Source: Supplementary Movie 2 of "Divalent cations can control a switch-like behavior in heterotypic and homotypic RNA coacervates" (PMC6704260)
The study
The authors use a cell-free model system, an arginine-rich peptide (RP3) and a long single-stranded RNA (polyU, 800–1000 kDa), to test how divalent cations such as Mg2+ affect liquid droplets made of peptide plus RNA or of RNA alone.

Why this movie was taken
It belongs to the tests on RNA-only droplets, with no peptide present. The starting sample holds preformed polyU droplets (1.5 mg/mL polyU, 35 mM MgCl2, 10% PEG 8000, Tris buffer pH 7.5) on Tween-treated coverglass at room temperature. Green is a short fluorescent RNA probe (FAM-UGAAGGAC, 0.5 µM) that marks the droplets. During imaging on a confocal microscope (63x oil objective), small volumes of EDTA, which chelates Mg2+ (to 50 mM), and of concentrated MgCl2 (to 100 mM) are injected into the sample, in alternation. Single panel. Scale bar 20 µm. Playback is 50 frames per second; the real time between frames is not given, and no clock is printed.

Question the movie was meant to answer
How do the polyU RNA droplets respond when the available Mg2+ is changed by adding EDTA or MgCl2?

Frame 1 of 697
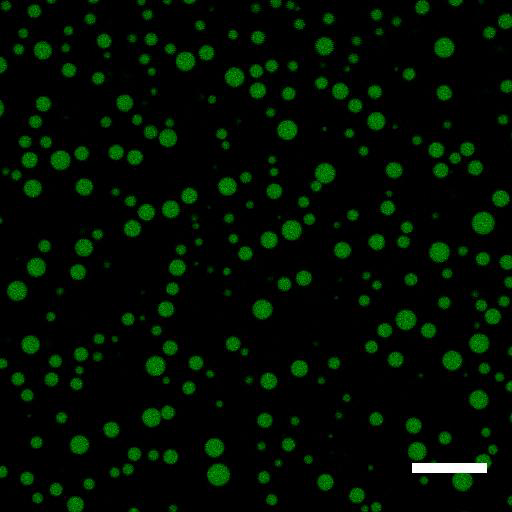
PolyU, a long and nearly unstructured RNA, has condensed here into droplets without any protein or peptide. Each chain carries a negative phosphate at every nucleotide, so chains normally repel one another. Mg2+ at 35 mM screens and probably bridges those phosphates, and PEG crowds the chains, favouring separation into an RNA-rich phase and a dilute phase. Uridine pairs and stacks weakly, so the contacts should be short-lived and the condensate liquid. The FAM-labelled RNA probe partitions into the dense phase, so its signal reports where polyU is concentrated; it does not measure Mg2+ directly.

The system begins in its two-phase state: hundreds of separate droplets, roughly 1 to 6 µm across, hold the probe while the surrounding solution is nearly dark. Their round outlines fit surface tension acting on a liquid, and the probe fills each one evenly, with no visible shell or hollow core. Some neighbours touch without having merged, but one frame cannot show whether they will fuse. The size range probably reflects earlier growth and coalescence, plus droplets cut at different heights by the optical section.

The experiment will ask whether these droplets depend continuously on free Mg2+: EDTA will take it away, and added MgCl2 will restore it.

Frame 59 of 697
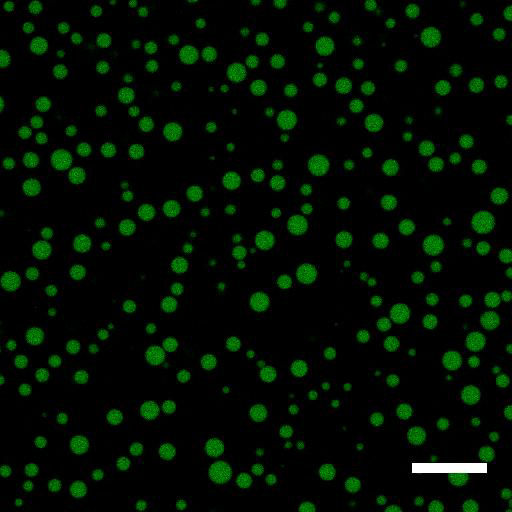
The polyU droplets are still in their two-phase state, and they now show that they are liquid: some neighbours coalesce. Right of centre, two small neighbouring droplets became one larger round droplet within about ten frames. Near the middle, a droplet that came into view beside another was absorbed by it, and the product is again round and evenly filled with probe. Surface tension can reshape the merged drop only if polyU chains keep exchanging their Mg2+-dependent contacts, so this supports the earlier inference of short-lived bonds. Not every close pair fuses: one in the lower left separated slightly instead.

The other droplets jostle and shift slightly, as Brownian motion and weak flow would cause. Small ones fade in and out, probably by crossing the optical section, and some newcomers may be settling from above.

The probe stays concentrated in the droplets and the surroundings stay dark, so there is no sign yet that EDTA has lowered free Mg2+ here. This stretch serves as the baseline.

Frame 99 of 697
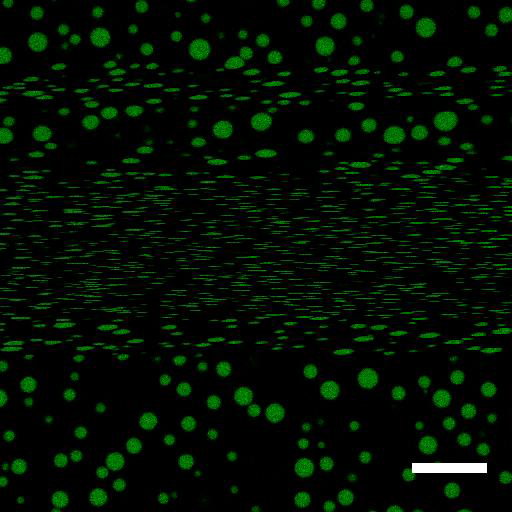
The polyU droplets stay in their two-phase state until bulk flow abruptly sweeps them along, most likely as the first injection enters the sample. Up to frame 92 the droplets mostly hold their places, and two small neighbours right of centre merge into one round droplet, continuing the baseline coalescence.

In frame 99 the thin streaks are probably not stretched droplets. The confocal builds its image line by line, so droplets carried against the scan direction are recorded as flattened, and more of them cross the scan line. Two flattened bands separated by rounder droplets suggest the flow came in two pulses within one scan.

Round, evenly filled droplets after the last streaked band show that the condensates survive being moved, and they are a newly arrived set. The probe remains concentrated and the surroundings dark, so the polyU has not visibly dissolved. If this is EDTA, it has probably not yet mixed in enough to strip Mg2+ here.

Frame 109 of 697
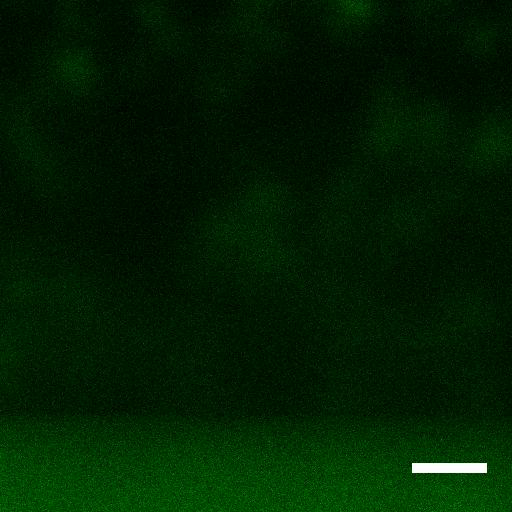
The polyU condensates appear to lose their two-phase state abruptly. Through frame 107 the droplets stay round, evenly filled and almost stationary, until a jolt displaces those scanned last. By frame 109 no sharp droplet remains, only faint, broad patches and then a uniform glow in the last-scanned part.

This is the response expected if EDTA has arrived: it binds Mg2+, the phosphates lose their screening and bridging, and repulsion drives the chains apart. The probe then spreads through the solution. The glow, clearly above the dark surroundings seen before, supports that reading. Its sharp onset across the full width, in an image built line by line, points to a sudden shift of fluid or focus rather than a real boundary.

The hazy patches could be dispersing polyU or droplets out of focus, so dissolution is likely but unproven until focus settles. The flow at frame 99, which I called the probable first injection, may have been only a mechanical disturbance, since droplets persisted unchanged after it.

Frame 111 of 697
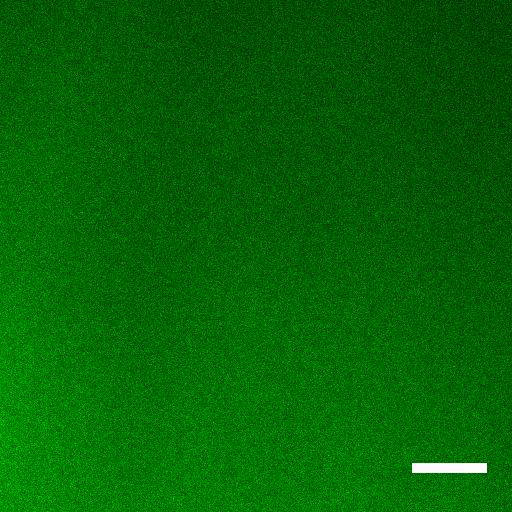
The polyU has very probably left its condensed phase and gone into solution: no droplets or hazy patches remain, and the probe now glows diffusely across the whole field. Defocus alone would dim a confocal section of droplets, leaving it as dark as the dilute phase was. A bright, featureless signal instead means probe has been released into the fluid, which strengthens the case for dissolution by EDTA. With Mg2+ chelated, phosphate repulsion probably outweighs the crowding by PEG, which is still present though slightly diluted.

The switch takes only a few frames, as expected for small liquid droplets held by weak, short-lived contacts. The glow that filled only the last-scanned part at frame 109 now fills the field, so that edge marked a moment in the scan.

The signal is still stronger toward the lower left, so the released RNA is probably not yet evenly mixed. Some brightening could also come from FAM being less quenched or from a pH change.

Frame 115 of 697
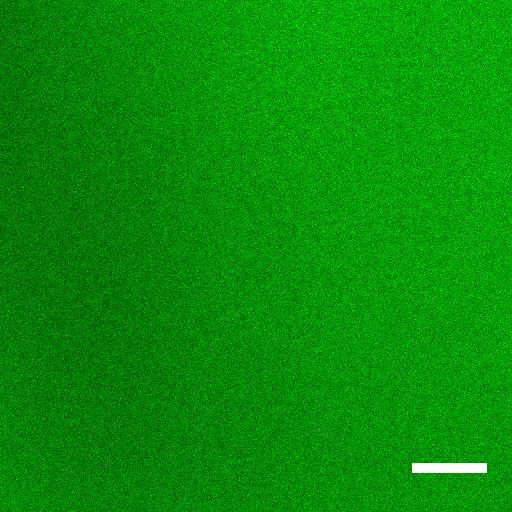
The polyU stays dissolved while the surrounding fluid is still being mixed. No droplets return, even as the diffuse probe signal climbs across most of the field, so phosphate repulsion probably still prevails with Mg2+ bound by EDTA. RNA clusters too small to resolve cannot be excluded.

The probe's gradient reverses: it was richest toward the lower left, a second rich region enters from the right by frame 112, and by frame 115 the upper right is richest. Diffusion within the field would only flatten the first gradient, so probe-rich fluid is probably arriving from outside, carried by stirring after the injection. Droplets dissolving elsewhere, including those settled near the glass, could supply it. A shift in focal height or a change in FAM brightness could contribute to the rise.

The glow now maps the short probe more surely than polyU. Once the condensate is gone, the two may separate, because the long polyU chains should diffuse far more slowly.

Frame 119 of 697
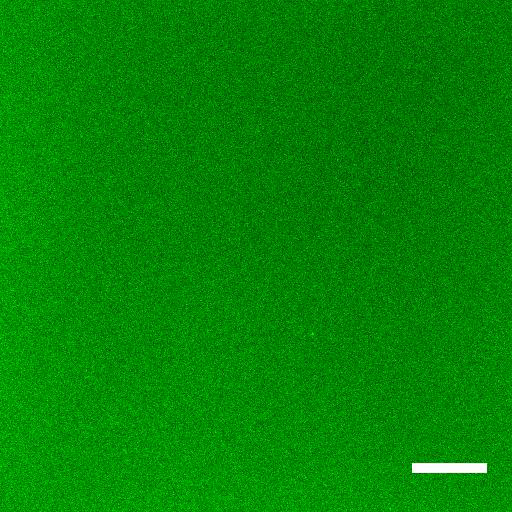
The polyU stays dissolved while the released probe continues to be redistributed by flow. The signal evens out by frame 116, but by frame 119 the gradient has reversed again, now richest along the left and poorest toward the upper right. Diffusion alone would have kept flattening it, so this second reversal strengthens the case for stirring, and a gradient that moves cannot be uneven illumination. The rise at frame 115 was therefore probably a passing probe-rich parcel rather than a lasting increase. The poorer fluid that follows could be diluted by the injected EDTA solution, which should carry no probe, though the frames cannot identify it.

A single tiny bright point appears below the centre in frame 119. It could be a surviving RNA cluster, passing debris or noise, and one point in one frame is no evidence of renewed condensation. Chelated Mg2+ still seems too scarce to hold the chains together, even as local mixing changes.

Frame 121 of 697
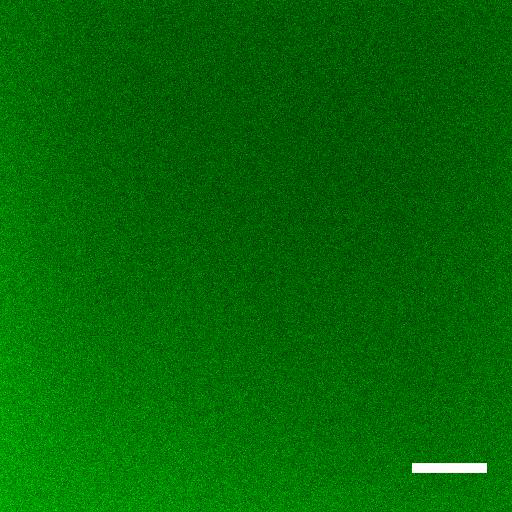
The polyU stays dissolved while probe-poor fluid spreads through most of the field. The lower level that had begun at the upper right by frame 119 now reaches across the centre, and the probe stays plentiful only toward the lower left. Much of the fall near the left is already present at frame 120. Photobleaching should dim the field gradually and fairly evenly, and diffusion should flatten the gradient. Here the gradient steepens as the signal falls, so incoming fluid, probably diluted by the injected EDTA solution, is the better explanation, although a change in focal height could contribute.

Renewed condensation could also empty the surrounding solution by drawing probe into droplets, but no droplets appear to account for the loss. The bright point seen at frame 119 is reduced to at most a trace in the same place. A lone point that fades, and neither grows nor multiplies, fits a small particle drifting out of focus better than renewed condensation. Free Mg2+ probably remains too low for polyU to condense, in both the probe-rich and probe-poor fluid.

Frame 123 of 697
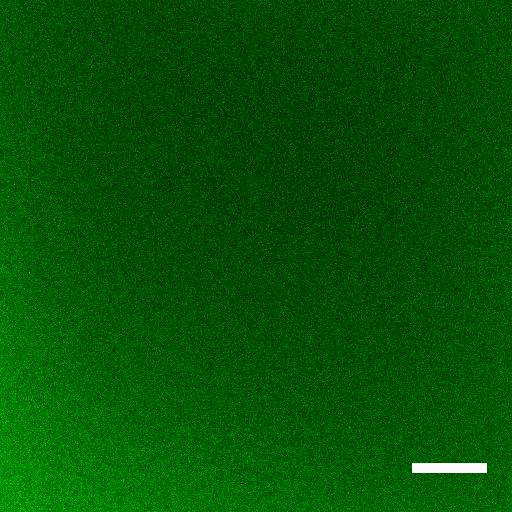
The polyU stays dissolved as the probe-poor fluid advances further, now thinning the probe even in the lower-left region that was still rich at frame 121. The signal falls across the whole field without any droplet or granule appearing, so the loss is not probe being gathered into visible condensates.

The poorest fluid still lies in the upper centre, and probe rises steeply toward the lower left and slightly toward the right edge. This continues the trend of the last few frames and fits a parcel of dilute fluid, probably carrying injected EDTA, still being drawn through the sample. Part of the field-wide drop could also come from a focus shift or dimmer FAM.

Since the level changes this much while the RNA stays uncondensed, diffuse brightness tracks local mixing here and cannot gauge how completely the droplets dissolved. The better sign of low free Mg2+ is the continued absence of droplets.

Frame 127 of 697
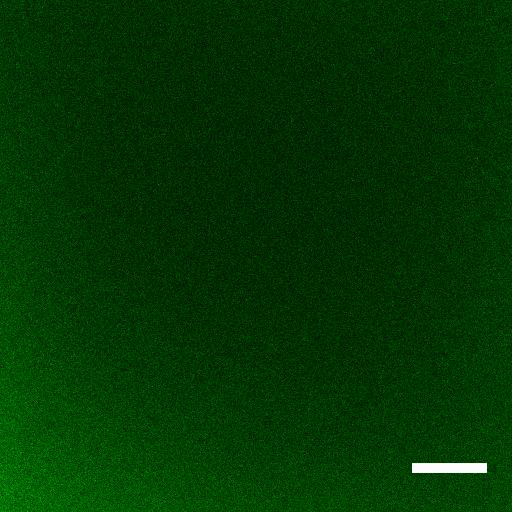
The polyU stays dissolved, and the fluid in view keeps losing probe without any droplet or granule forming to take it up. Much of the fall is already present by frame 124, and it continues more gradually to frame 127, so the change is slowing.

The probe dims across the whole field while its distribution barely changes: it remains richest toward the lower left, poorest through the centre and slightly higher at the right edge. A travelling parcel should shift the gradient as it passes, so my earlier picture of an advancing dilute front fits this stretch less well. Dilution reaching the field from above, a focus drift or dimmer FAM could each lower the signal everywhere, and these frames cannot separate them.

Renewed condensation outside the optical section could also deplete the probe, but nothing here shows it. EDTA probably still holds free Mg2+ below what polyU needs to condense.

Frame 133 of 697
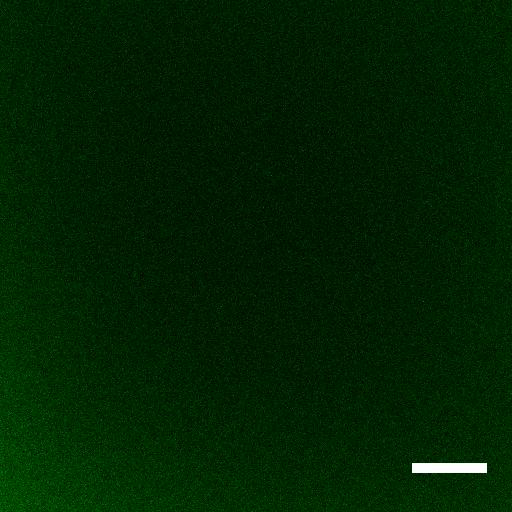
The polyU shows no sign of condensing again, and the diffuse probe signal keeps sinking, with no droplet or granule forming to collect it. The steady drop across these frames means the slowing I noted at frame 127 has not led to a plateau.

The pattern stays nearly fixed as it dims: the probe signal is strongest at the lower left, weakest through the centre and slightly higher at the right edge. Released probe should even out as it diffuses, so dilution alone explains this poorly. The optical section may instead be drifting out of the fluid, probably toward the coverglass, with slight tilt or field curvature darkening the centre first. Bleaching with replenishment from the edges could contribute, so my earlier reading of probe-poor EDTA solution entering is now less secure.

If focus is leaving the sample, the missing droplets say less about free Mg2+ than before. Dissolution still rests mainly on the bright, featureless glow at frames 111 to 115.

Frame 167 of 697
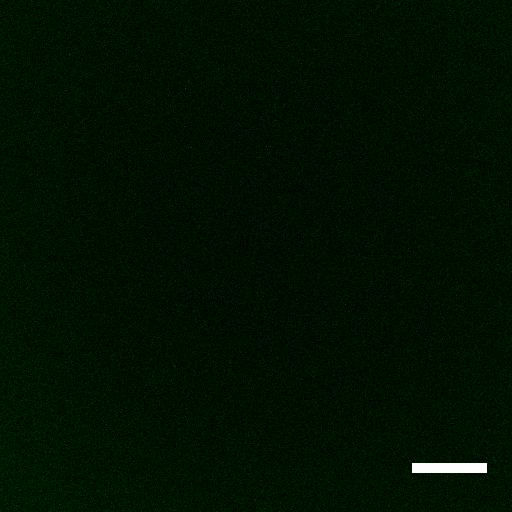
The polyU still shows no sign of condensing, and the probe released from it has faded to about a tenth of its peak, though it still stands above the near-zero signal of the original dilute phase. The fall is steepest up to about frame 144 and then slows, while the excess at the lower left almost disappears.

This slowing and evening out fit probe spreading into the fluid above. Droplets settled near the glass would have held much of the probe in a thin layer, so dissolving them would give a bright local glow that then fades as the probe disperses through the deeper sample. My frame 133 doubt about dilution was therefore probably too strong. Bleaching is unlikely to cause a tenfold loss, because the intact droplets kept a steady brightness through nearly a hundred frames of scanning; focus drift remains possible.

A tiny bright point below the centre comes and goes between about frames 141 and 163, wandering within roughly 4 µm, and is gone by 167. It is probably a small particle drifting through the focal plane, and does not grow or multiply as renewed condensation would require. Nothing yet indicates that Mg2+ has been restored.

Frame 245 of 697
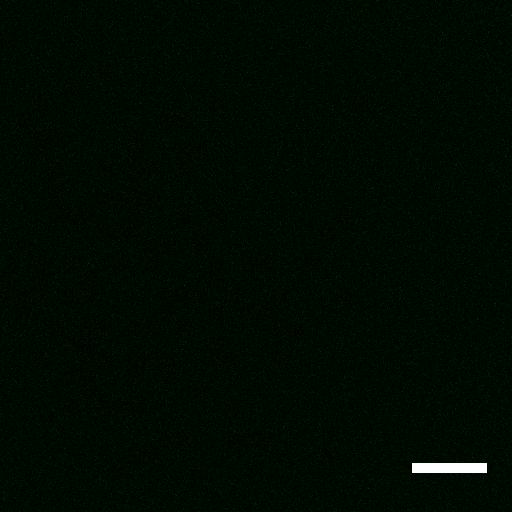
The polyU remains uncondensed, and the probe it released is now spread evenly but still thinning slowly. The remaining excess along the left and lower left flattens out by about frame 206. From frame 219 to 245 the signal still drops by about an eighth, at much the same gentle rate as before, so it has not reached a plateau. A fast loss followed by this long, slow tail fits the probe continuing to spread through the deeper sample, as I proposed at frame 167. Slow focal drift could give a similar decline, and some bleaching cannot be excluded.

The field looks dark, but it still carries nearly a tenth of the signal the original droplets had, whereas the fluid between those droplets gave almost none. Much of the probe therefore seems to remain dissolved.

No droplet or lasting granule appears, so PEG crowding alone does not visibly bring the chains back together here. The dissolved state seems to persist for as long as EDTA holds the Mg2+, though condensation outside this optical section would go unseen. Nothing suggests that MgCl2 has arrived yet.

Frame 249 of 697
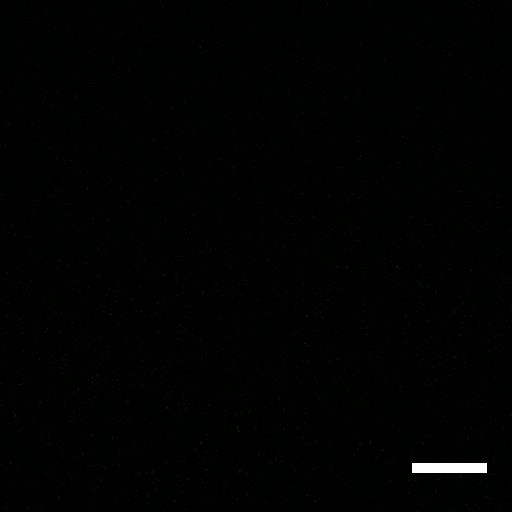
The dissolved probe signal cuts out abruptly, but this is not polyU recondensing. At frame 247 the fluid keeps its steady level through most of the scan, then falls to nearly nothing within a few scan lines, at once across the full width, and the whole field is dark afterwards. Condensation would take longer than a few lines, and would gather probe into bright droplets, and mixing would not reach the whole width together. A jolt that moves the focal plane out of the fluid, or a recording stopped partway through a scan and then restarted, would look like this. Either could accompany the MgCl2 injection, but nothing here shows that Mg2+ has arrived.

The specks in the dark field are at the level of noise and give no evidence for nascent condensates.

The cut-off does show that the even field at frame 245 still held measurable signal, most likely dissolved probe, rather than only the detector's floor. If the focus has moved, the present darkness says little about whether the polyU is dissolved or condensed.

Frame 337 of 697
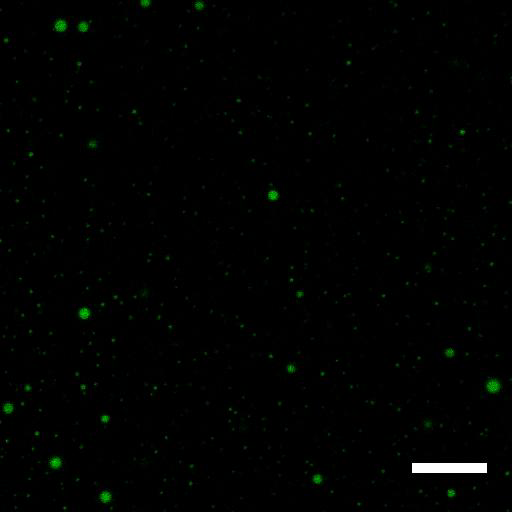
The polyU is condensing again, so MgCl2 has probably been injected and now exceeds what EDTA can bind. Mg2+ again screens and probably bridges the phosphates, and the chains separate into probe-rich droplets. Up to about frame 285 the faint specks do not keep their places, which fits noise. From about 289 to 293 tiny spots appear that do stay in place, and the first larger droplet, a faint blur near the lower left at 285, is clear by 293. Numbers then climb steadily. By frame 337 about twenty round droplets, some 2 to 4 µm wide, lie among hundreds of tiny ones.

The larger droplets do not visibly grow from the tiny ones. Several come into view faint and already nearly full-sized, then sharpen, so they probably formed and coalesced higher up and are settling toward the glass. Many then hold their places, while some near the top drift. The tiny ones may be younger condensates held at the glass, and their brightening could reflect probe uptake or improving focus.

Condensation becomes visible only about 40 frames after the signal loss at frame 247, so that cut-off was a separate event. Droplets forming above the optical section in between would have gone unseen.

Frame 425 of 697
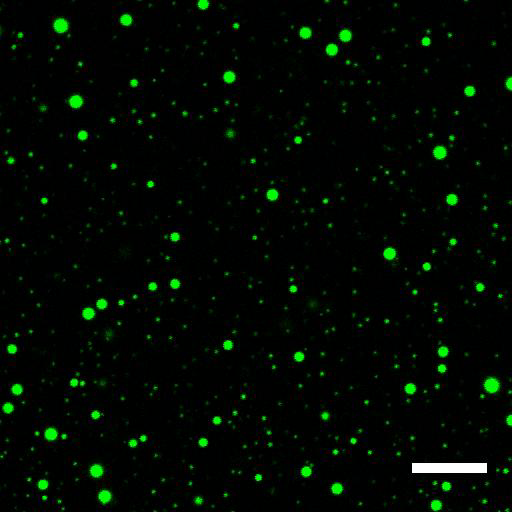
The polyU keeps recondensing, and the rebuilt droplets behave as liquid again. The clearest proof is the pair near the upper left: the two draw together, touch by about frame 410, form one elongated droplet by 415 and are one larger, round droplet by 425. Just below them, a droplet takes in a blurred, settling neighbour between frames 381 and 393 and also rounds up. Mg2+ therefore probably restores the same short-lived contacts rather than locking the chains into a gel. Some other close neighbours stay separate.

Clear droplets multiply to several dozen, and blurred ones still come into view, which supports settling from above. Some wander across the glass while others hold their places.

The larger droplets brighten together, long-settled and newly landed alike, until their signal reaches the detector's ceiling by about frame 400. A shared rise points to a change throughout the sample, probably Mg2+ mixing in and strengthening RNA packing or probe partitioning, rather than to each droplet's age; a change of focus or setting could also contribute. Saturation makes further packing invisible and can account for much of the slight widening. The surrounding fluid stays dark, so the gain is confined to the condensed phase. The droplets remain sparser than at the start, so recovery is incomplete in this section.

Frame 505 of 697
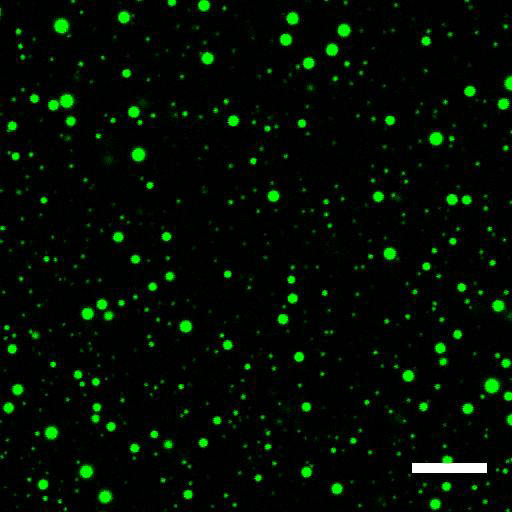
The polyU droplets have probably finished most of their local Mg2+-driven recondensation, and the population near the glass now grows mainly by delivery from above. Clear droplets rise from several dozen to roughly eighty or ninety, and newcomers repeatedly appear as a blur, then sharpen at nearly full size. One in the upper left does so between frames 438 and 452, then stays put at the same size. That is settling of dense RNA liquid, rather than growth from the tiny specks.

Droplets already present hardly widen, and many tiny ones stay tiny, so neither strong uptake of polyU nor rapid Ostwald ripening is evident; saturated signal hides any further packing.

Coalescence continues but waits on encounters. At the lower left, a small droplet and its neighbour come into contact by about frame 457 and are one round droplet by 467. A small droplet touching a larger one at the upper left at frame 477 is gone by 479; it may have been absorbed, or lifted out of focus, since it had been blurring in and out. Some droplets wander while others barely move, possibly held by the glass, and several close pairs remain separate. The dark surroundings give no sign of renewed chelation.

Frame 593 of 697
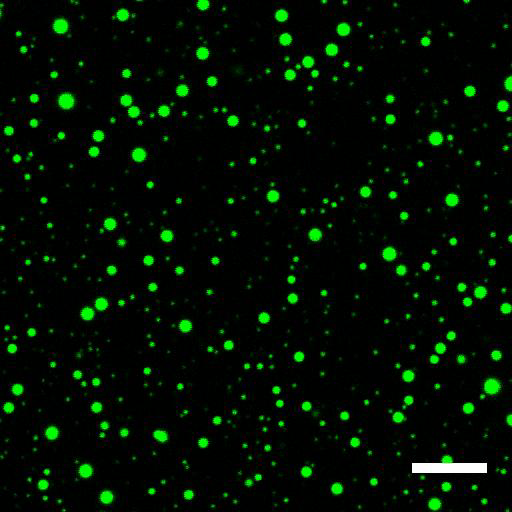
Coalescence now coarsens the polyU droplets alongside continued settling, so the condensed phase is ripening mainly by collisions. At the upper left, the close pair fuses by frame 520; a third droplet then drifts up beside the product, lingers there from about frame 549 to 578, and is absorbed by 593, leaving one larger round droplet. The right-hand pair also merges by frame 534, and an elongated droplet at the lower left in frame 593 is probably a fusion still relaxing. Once fusion starts, Mg2+-linked chains rearrange quickly; the long wait suggests that draining the fluid film between droplets, or slow encounter, sets the pace. Another pair at the lower left stays apart throughout.

Newcomers still arrive: one near the centre is blurred at frame 520 and sharp at 534, at nearly full size. A left-side droplet blurs, then sharpens again, perhaps lifting off the glass thermally, so some droplets are probably only loosely held. The fluid stays dark, with no sign of EDTA acting again.

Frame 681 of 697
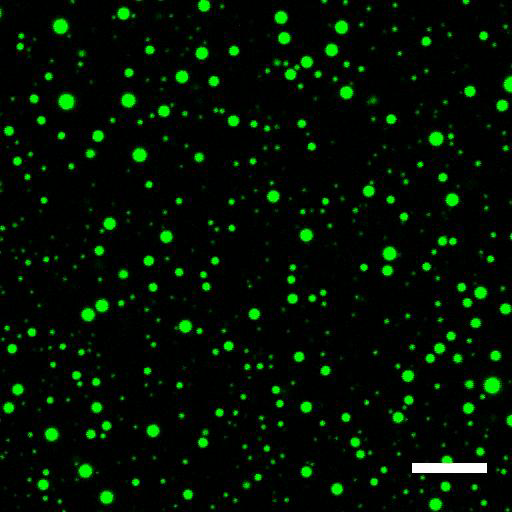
The polyU condensed phase keeps coarsening by the same two routes, settling and coalescence, under Mg2+ levels that evidently still favour condensation. The elongated droplet at the lower left is round by frame 608, which confirms it was a fusion relaxing under surface tension. The close pair at the upper left is still two droplets at frame 608 and one larger round droplet by 622. Contact-range neighbours still often wait: the lower-left pair stays apart, and a droplet right of centre shifts around its larger neighbour without fusing, so encounter or film drainage probably remains limiting.

Droplets still arrive from above. One in the upper right is a blur at frame 622 and sharp at nearly full size by 637, and two more land by 666 and 681. Nearby, another blurs, sharpens and blurs again, supporting weak attachment and thermal lifting.

Droplets that stay put hardly change size, so Ostwald ripening remains slow. The fluid stays dark, with no sign of a second EDTA addition.

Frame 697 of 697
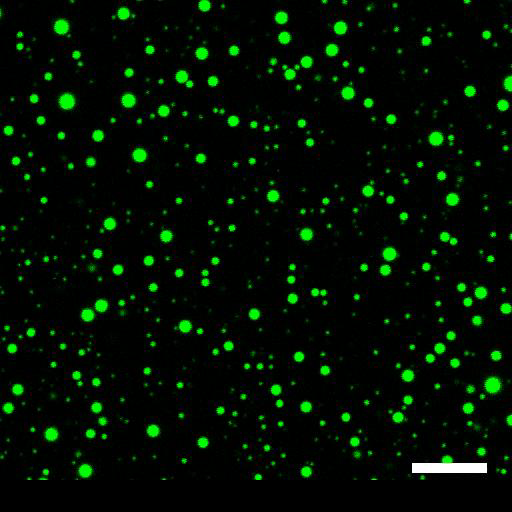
The polyU ends the movie in its two-phase state, with liquid droplets still gathering on the glass. Blurred droplets at the upper left and upper right sharpen by frame 692 as they settle, and another arrives beside a larger neighbour by 689. One near the lower right blurs, as if lifting. Several small droplets drift into close pairs, but I see no unambiguous fusion, and the long-waiting lower-left pair stays separate, so encounter or film drainage probably still limits coarsening. The empty strip at the bottom of the last frame is an unfinished scan, not dissolution.

Overall, the frames show one clear cycle: abrupt dissolution, probably by EDTA, then droplet return, probably once MgCl2 exceeded the chelator. With no peptide present, polyU condensation therefore appears reversible and controlled by available Mg2+. Loss took only a few frames and recovery hundreds, but the slow return includes mixing and settling, so it does not measure the rate of condensation itself.

